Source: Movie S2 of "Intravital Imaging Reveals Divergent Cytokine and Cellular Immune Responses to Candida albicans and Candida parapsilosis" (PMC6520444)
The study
The authors inject Candida yeast (C. albicans or C. parapsilosis) into the swimbladder of transparent zebrafish larvae at 4 days postfertilization, as a model of mucosal infection, and image host immune cells, immune signalling and fungus in the live, anaesthetised fish.

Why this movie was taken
To examine the shape, behaviour and identity of cells in which a cytokine reporter is on. The larva is TgBAC(tnfa:GFP) x mpeg1:dTomato, infected with C. albicans and filmed at about 26 h postinfection. Green: GFP reporting expression of tnfa (the cytokine TNF-alpha). Red: dTomato in macrophages. Overlap of green and red appears yellow to orange. Cyan: C. albicans. The white outline is drawn and marks the swimbladder boundary. Single panel; each frame is a confocal maximum projection of 11 planes (20x). 28 frames over 32 min 39 s, so about 1.2 min apart; no clock is printed. Scale bar 100 µm.

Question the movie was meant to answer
Which cells carry the tnfa reporter signal, where are they relative to the fungus and the swimbladder, and do they move or change shape over time?

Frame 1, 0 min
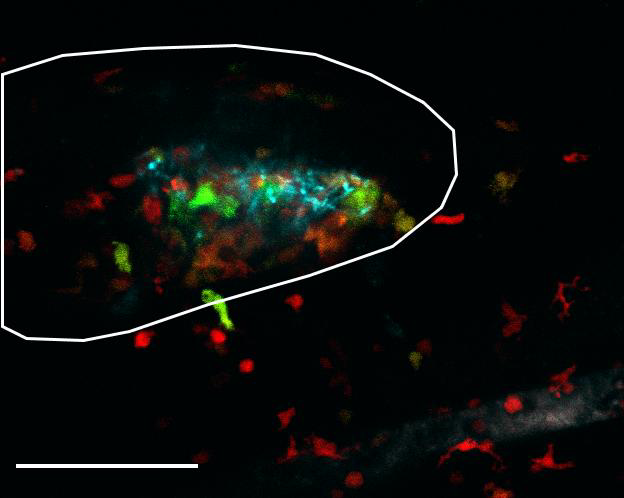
The larval swimbladder is an epithelium-lined, normally gas-filled sac, used here as a mucosal surface. *C. albicans* can grow there as invasive filaments, and phagocytes are recruited to contain it. In other infections, macrophages sensing microbes switch on tnfa, whose product activates leukocytes and epithelium. The movie asks which cells have done so, and whether they move. GFP is slow to mature and long-lived, so it reports tnfa transcription over preceding hours, not secretion at this moment.

By 26 h, the response is already established and spatially focused. *Candida* forms a patch of bright points and short strands, probably including filaments, and leukocytes crowd against it. Many cells there carry both dTomato and GFP, identifying tnfa-expressing macrophages. A few GFP-bright cells beside the fungus show little dTomato; they could be neutrophils, epithelial cells or macrophages with weak mpeg1 expression. An elongated double-positive cell, about 25 µm long, straddles the drawn boundary, as a migrating macrophage might, although the projection cannot show whether it crosses the wall.

Farther away, most macrophages, rounded or branched, lack detectable GFP, with a few weakly positive exceptions. tnfa activation therefore appears concentrated around the infection, perhaps through fungal contact or local signals, rather than shared by all macrophages.

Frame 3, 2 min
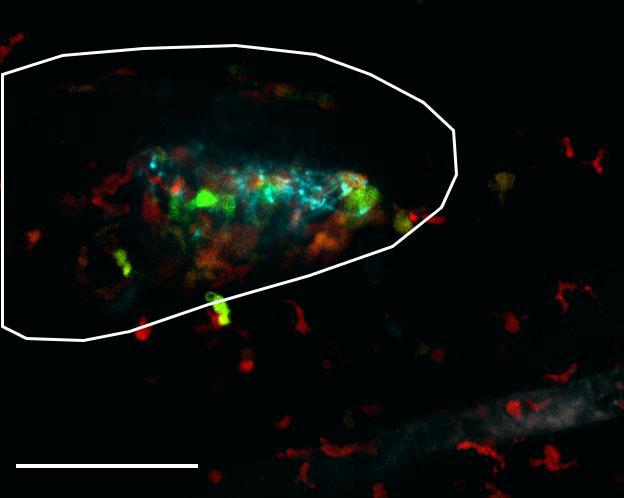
Macrophages around the swimbladder are crawling and remodelling on a scale of about a minute, while the tnfa-expressing cells packed against *Candida* mostly hold their places. Such fast shape change points to actin-driven protrusion and contraction. Outside the sac, one dTomato-only macrophage goes from rounded to branched to elongated, and another near the tip extends roughly 10–15 µm across the drawn boundary, reaching a tnfa-positive cell in projection. This suggests recruitment, but passage through the epithelium is unproven.

The double-positive cell at the lower boundary stays put, shortening and thickening slightly while keeping a small loop at its inner end, perhaps a vacuole or curled protrusion. A dTomato-only neighbour comes to overlap it, possibly making contact. Inside the sac, another double-positive cell briefly forms a rounded body with a tail, then compacts, so tnfa expression does not preclude motility. The fungal patch and the brightest reporter cells barely change, consistent with phagocytes retained at the fungus.

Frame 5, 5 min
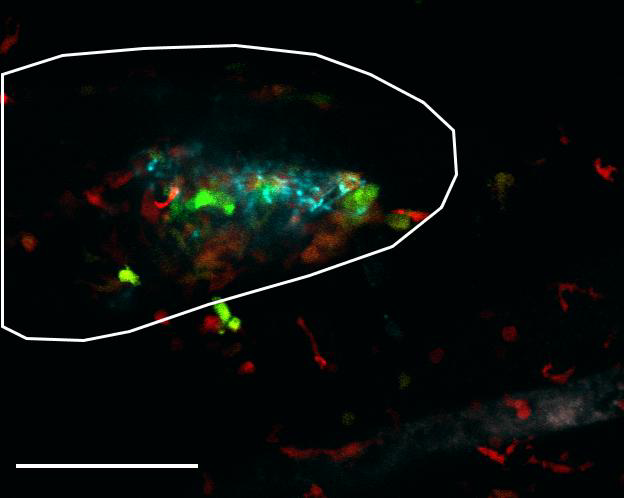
The macrophages are crawling by extending at one end and retracting at the other. At the swimbladder tip, the dTomato-only cell draws in its outer tail and advances about 10 µm, so it now lies wholly inside the outline, beside a flattening tnfa-positive cell. This strengthens the case for recruitment, though it could still be crawling over the wall. Traffic is not all inward: another dTomato-only macrophage outside stretches to about 30 µm and shifts away from the sac.

The double-positive boundary cell loses its inner loop, which therefore looks more like a transient protrusion than a vacuole, then pushes out a rounded, bleb-like knob at its outer end and slips slightly outward. The double-positive cell inside rounds up and shifts several micrometres, so both tnfa-expressing cells are remodelling without clearly approaching the fungus.

Beside the largely unchanged fungus, a dTomato-rich cell curls into a crescent, perhaps wrapping a neighbour or target; no engulfed *Candida* is evident.

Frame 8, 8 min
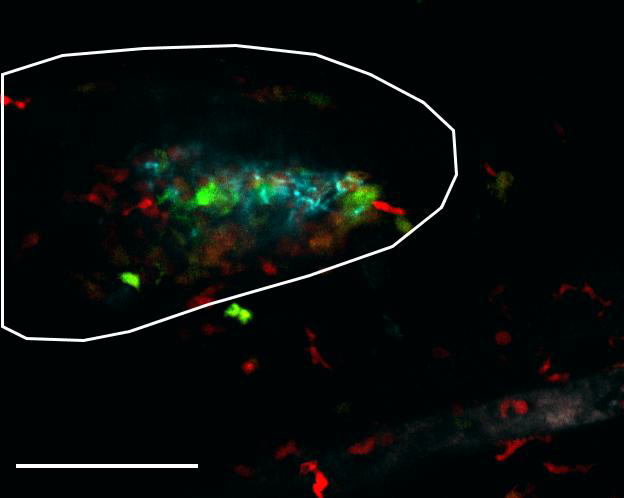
The macrophages keep patrolling, and one from the tip now reaches the infected cluster. This dTomato-only cell first compacts over its tnfa-positive neighbour, then sends a thin process toward the fungus and pulls its body after it, moving about 10 µm to end against the tnfa-expressing cells. That order fits actin-driven migration, probably guided by local chemoattractants. It still lacks detectable GFP, as expected for a newcomer, since even immediate tnfa induction would take longer to show.

The tnfa-expressing boundary cell does the opposite: it draws its inner end out of the outline, throws out hooked arms, then retracts them into a compact, two-lobed body outside. A dTomato-only cell, perhaps its former neighbour, now lies along the boundary. The inner double-positive cell extends and withdraws fine processes with little net travel, as if probing.

The crescent-shaped macrophage uncurls within minutes, which weakens the wrapping interpretation. A GFP-bright cell at the fungus appears to lose its side lobe, so retained cells also remodel.

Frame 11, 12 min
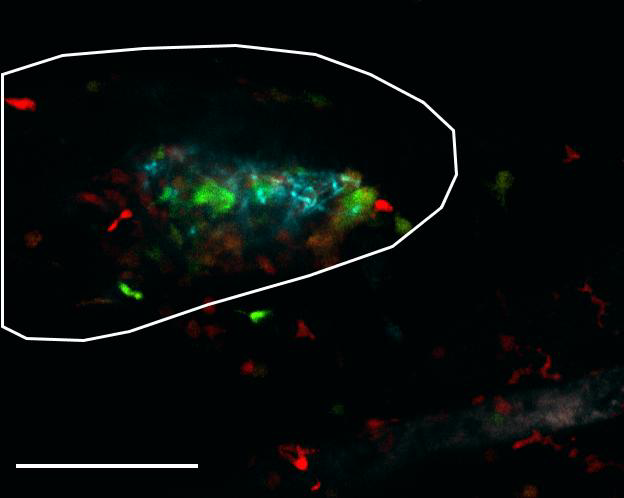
The tnfa-expressing macrophages now differ in what they do: one migrates while another spreads at the fungus. The double-positive cell outside the lower boundary compacts, polarises with a thin trailing tail, and travels about 10 µm along the outside of the sac, showing that reporter-positive cells can crawl directionally. The inner double-positive cell dims abruptly, recovers within about a minute, and then stretches out. GFP cannot be lost and remade that fast, so the cell probably left the imaged depth or thinned briefly.

Against *Candida*, the GFP-bright cell broadens to roughly 25 µm, through a two-lobed stage. It may be spreading over fungus, although a second GFP-positive cell coming into view is also possible.

The dTomato-only newcomer draws in its rear and rounds up against its tnfa-positive neighbour, consistent with arrest after recruitment. At the cluster's other end, a dTomato-only macrophage, probably the former crescent, retreats about 10 µm, rounds, then extends a new process away from the fungus, so not every cell there is retained.

The fungal mass keeps its pattern but slides slowly away from the swimbladder tip, at about 0.5 µm per minute and nearly 6 µm since the start. The gut and the weak reporter cells near the tip have hardly moved, so this is movement of the mass within the fish, not of the whole animal. Its cause is not shown.

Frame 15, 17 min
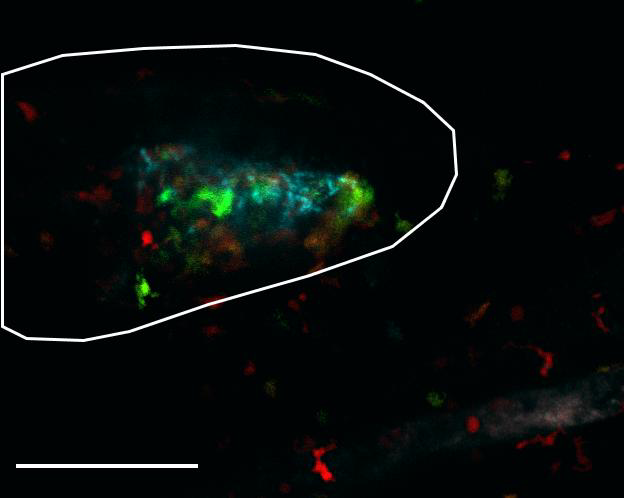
The tnfa-expressing macrophages keep reshaping whether or not they touch *Candida*, so reporter status does not fix their shape. The one outside the sac throws out a second arm, retracts it, then stretches within about a minute into a spindle of roughly 30 µm that reaches a dTomato-only macrophage. By 17 min only faint GFP remains near its leading end. GFP is not lost that quickly, so the cell probably crawled out of the imaged depth, though rupture is possible. Farther out, a weakly GFP- and dTomato-positive macrophage separates from a stationary dTomato-only cell and moves away from the sac, a second motile reporter cell. The inner tnfa-positive cell rounds, dims, then recovers with branches, again with little net travel.

At the fungus, the broadened GFP-bright cell narrows on one side and forms a hook, while the tnfa-positive cell at the tip end curves around the fungal margin. Both could be conforming to fungus, but engulfment is not shown. The fungal mass goes on sliding, now about 8 µm from its start, while the GFP-bright cell is not carried with it, so that cell seems not to be firmly anchored to the moving strands.

The retreating dTomato-only macrophage withdraws its outward process and crawls 15–20 µm along the cluster's edge, so its retreat was not a departure. The tip newcomer flattens and dims, weakening the case for stable arrest.

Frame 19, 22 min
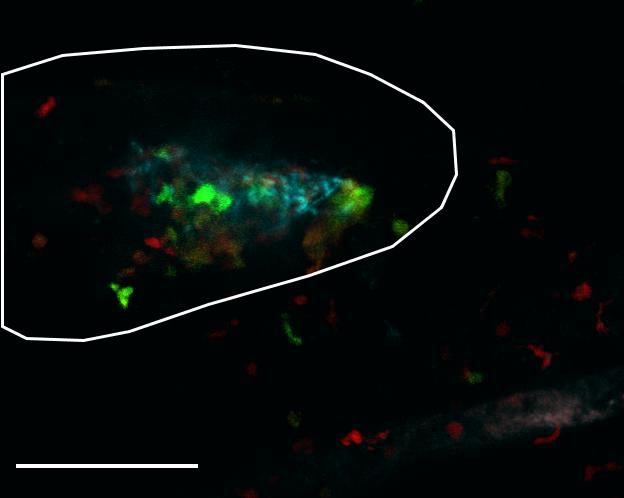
The tnfa-expressing macrophages differ in motility: those outside the sac and the inner one crawl, those against the fungus reshape in place, and weakly positive cells at and just beyond the swimbladder tip also hold their places. The GFP-positive cell outside the sac, probably the one that nearly vanished, is back within about a minute. It compacts beside dTomato-only neighbours, then thins into a curved strand nearly 20 µm long, pointing away from the sac. Such quick recovery favours movement through the imaged depth over rupture. The weak double-positive cell farther out travels about 20 µm, also away from the sac.

The inner tnfa-positive cell rounds, elongates, then becomes three-pronged, drifting about 10 µm away from the fungal cluster. This revises the earlier view that it only probes: it can make net progress, though not toward *Candida*.

At the fungus, the GFP-bright cell loses its hook and gathers into two unequal lobes, while the tip-end cell rounds up, so neither shape was a stable wrap. The dTomato-only macrophage at the cluster's edge stretches, then turns and shifts a few micrometres inward with a tail behind. It may still be sensing local cues. The fungal mass keeps its pattern and goes on sliding away from the tip, now more than 10 µm from its start, past the GFP-bright cell.

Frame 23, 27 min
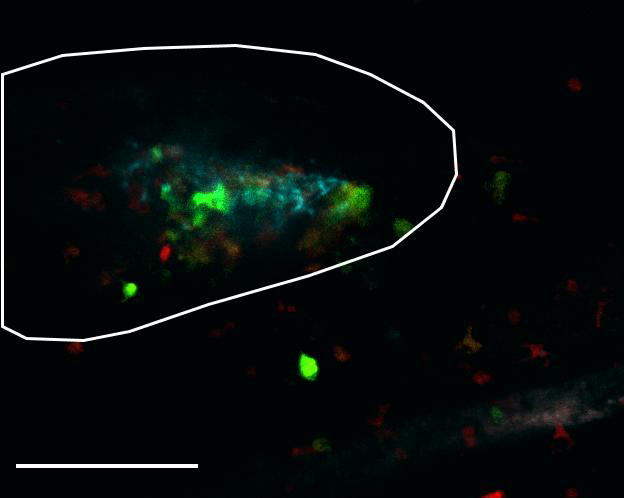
The tnfa-expressing macrophage outside the sac now migrates directionally away from the infection and then rounds up. Its strand fills out into a bright body that throws out three arms, polarises with a short tail and travels about 20 µm within roughly 4 minutes; it then nearly stops and draws its arms in. The thin strand was therefore probably only the part of the cell within the imaged depth. Its dTomato is dimmer than at the start, but dTomato has faded steadily in macrophages across the field while GFP has not, as photobleaching would produce; what remains still supports a macrophage. The weaker reporter-positive cell farther out moves another 20 µm or so toward the gut, so tnfa expression does not commit cells to approaching *Candida*.

The inner tnfa-positive cell goes from branched to a roughly 8 µm sphere with a thin tail, retracting most of the change within about a minute, probably by actomyosin contraction.

At the fungus, the GFP-bright cell merges its lobes, then flares again without leaving. From about 23 min it shows a round GFP-poor gap about 4 µm wide that stays in nearly the same place, perhaps a vacuole, phagosome or fold; no fungus is evident in it. The dTomato-only macrophage at the cluster's edge retracts its tail, shifts several micrometres and stays compact. The fungal mass has now slid about 13 µm from its start.

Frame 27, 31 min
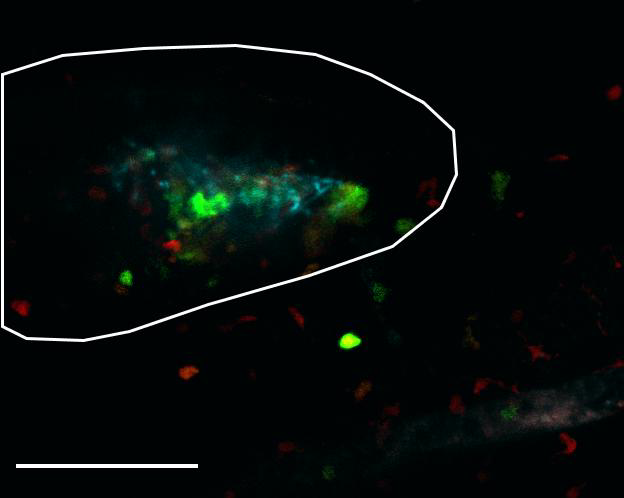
The tnfa-expressing macrophage outside the sac starts migrating again, so its rounding was a pause and not an arrest. It covers about 27 µm, roughly half of it in a single minute-long burst, passing through a wedge with dark gaps and a brief protrusion toward the sac before compacting. Its path now runs roughly along the sac wall, so the earlier outward run was not a sustained departure. Its dTomato overlap is clearer at 31 min despite the general fading, supporting its macrophage identity.

Near the swimbladder tip, a dTomato-only macrophage outside reaches the drawn boundary, briefly straddles it, then lies about 15 µm inside and spreads branches. This again suggests recruitment, though passage through the epithelium is unproven. Another macrophage moves nearly 20 µm away from the sac, so traffic remains two-way.

At *Candida*, the GFP-bright cell stays put while its outline changes. The gap seen since about 23 min stays at nearly the same place for several minutes, then opens to one side at 31 min as the cell becomes an arch. Its persistence fits a vacuole or phagosome better than a passing fold, but no fungus is visible inside. The inner tnfa-positive cell again branches and compacts, with a small shift toward the cluster. The fungal mass continues to slide away from the tip.

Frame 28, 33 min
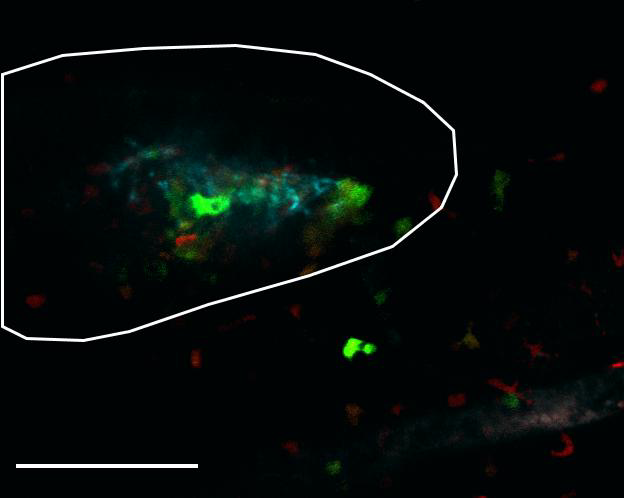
The tnfa-expressing macrophages are still remodelling as the movie ends; the bright one outside the sac keeps moving, while those against *Candida* and the weakly positive ones at the swimbladder tip stay in place. The cell outside the sac changes within about a minute from a compact body to a two-lobed one, pushing out a bulbous knob while its centre shifts only about 5 µm. This is probably a new protrusion after its pause.

At the fungus, the GFP-bright cell's arch closes again around a round dark gap about 4 µm wide, near where the gap lay before it opened. One brief opening in about 10 minutes leaves a vacuole, phagosome or fold all possible, and no fungus is visible inside. The inner tnfa-positive cell almost disappears, probably by leaving the imaged depth, as its earlier recoveries suggest.

The dTomato-only macrophage at the tip loses its inward branches and is compact at the boundary, weakening the earlier recruitment reading: it may have been probing. Another at the cluster's edge stretches and moves about 7 µm along it. The fungal mass has slid about 16 µm away from the tip over the movie but is still there, so half an hour of active phagocyte movement brings no visible clearance.

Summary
*Candida* in the swimbladder holds a dense phagocyte cluster that includes tnfa-expressing macrophages, while other macrophages patrol nearby tissue. GFP records tnfa transcription over preceding hours, so the response was established before filming.

From 0 to 5 min, macrophages extended and retracted within about a minute, as expected of actomyosin-driven crawling. By 8 min a dTomato-only cell had moved from the tip to the cluster, suggesting recruitment, and a tnfa-positive cell had left the lower boundary; it then crawled outside the sac until 33 min, pausing near 27 min. If it is one cell throughout, its net displacement was 75–80 µm. A weaker double-positive cell farther out moved about 65 µm away from the sac from 16 min on. An inner tnfa-positive cell alternated between branched and round until it nearly vanished at 33 min.

At the fungus, the brightest GFP cell stayed and reshaped continually. Weak reporter-positive cells at and beyond the tip also stayed, so staying put was not limited to fungal contact. Throughout, the fungal mass slid slowly away from the tip, about 16 µm in all. No fungal clearance was visible; its signal dims by about a third, but so does the gut's autofluorescence.

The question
The movie answers location and behaviour clearly, and identity partly. Reporter-positive cells concentrate against *Candida* inside the swimbladder, with a few elsewhere inside, at the boundary and outside (0 min). Many co-express dTomato, most convincingly the boundary and inner cells at 0–5 min, so at least some are macrophages. GFP-bright cells with little dTomato remain unidentified. dTomato fades steadily from the first minutes, by about 30% at 5 min and 80% at 33 min, while GFP does not. This is mostly photobleaching, so identity is best read early and late GFP-only appearance does not exclude macrophages.

They do change shape and some move: compare the boundary cell at 0, 5, 27 and 33 min. Cells at the fungus reshape in place (17, 27, 33 min). Passage through the epithelium is unproven.

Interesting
1. A tnfa-positive macrophage left the sac boundary and kept migrating outside, at a net 2.3 µm or so per minute. In wounded fins, tnfa-positive macrophages were slower than tnfa-negative ones, 0.32 against 1.09 µm per minute (PMC4521581), so reporter activity here does not imply slowness. The cell could carry cytokine signalling beyond the infection, or have been activated outside. Movement is fairly certain; origin is not, because its track is nearly lost at 17 min. Photoconverting swimbladder macrophages and tracking them in 3D with a labelled epithelium would test this.

2. The GFP-bright cell at the fungus held a GFP-poor gap about 4 µm wide in nearly the same place from about 23 min, open to one side only at 31 min. It could be a vacuole, a phagosome or a fold; no fungus is visible in it. That the gap lasts is fairly certain, what it is is not. Fast z-stacks with membrane and phagosome markers, comparing filamentous and yeast-locked *Candida*, would help.

3. The fungal mass slid about 16 µm away from the tip at a steady 0.5 µm per minute, largely keeping its pattern. Its tip-side edge retreated as its far end advanced, so the farther reach of strands by 33 min needs no hyphal growth, though some growth is not excluded. The gut and tip cells moved only a few micrometres and the GFP-bright cell was not carried along, so this was not fish drift. Fluid or wall movement, or pulling by phagocytes, could cause it; nothing here tells them apart. 3D imaging with a labelled epithelium, with and without macrophage depletion, would test this.

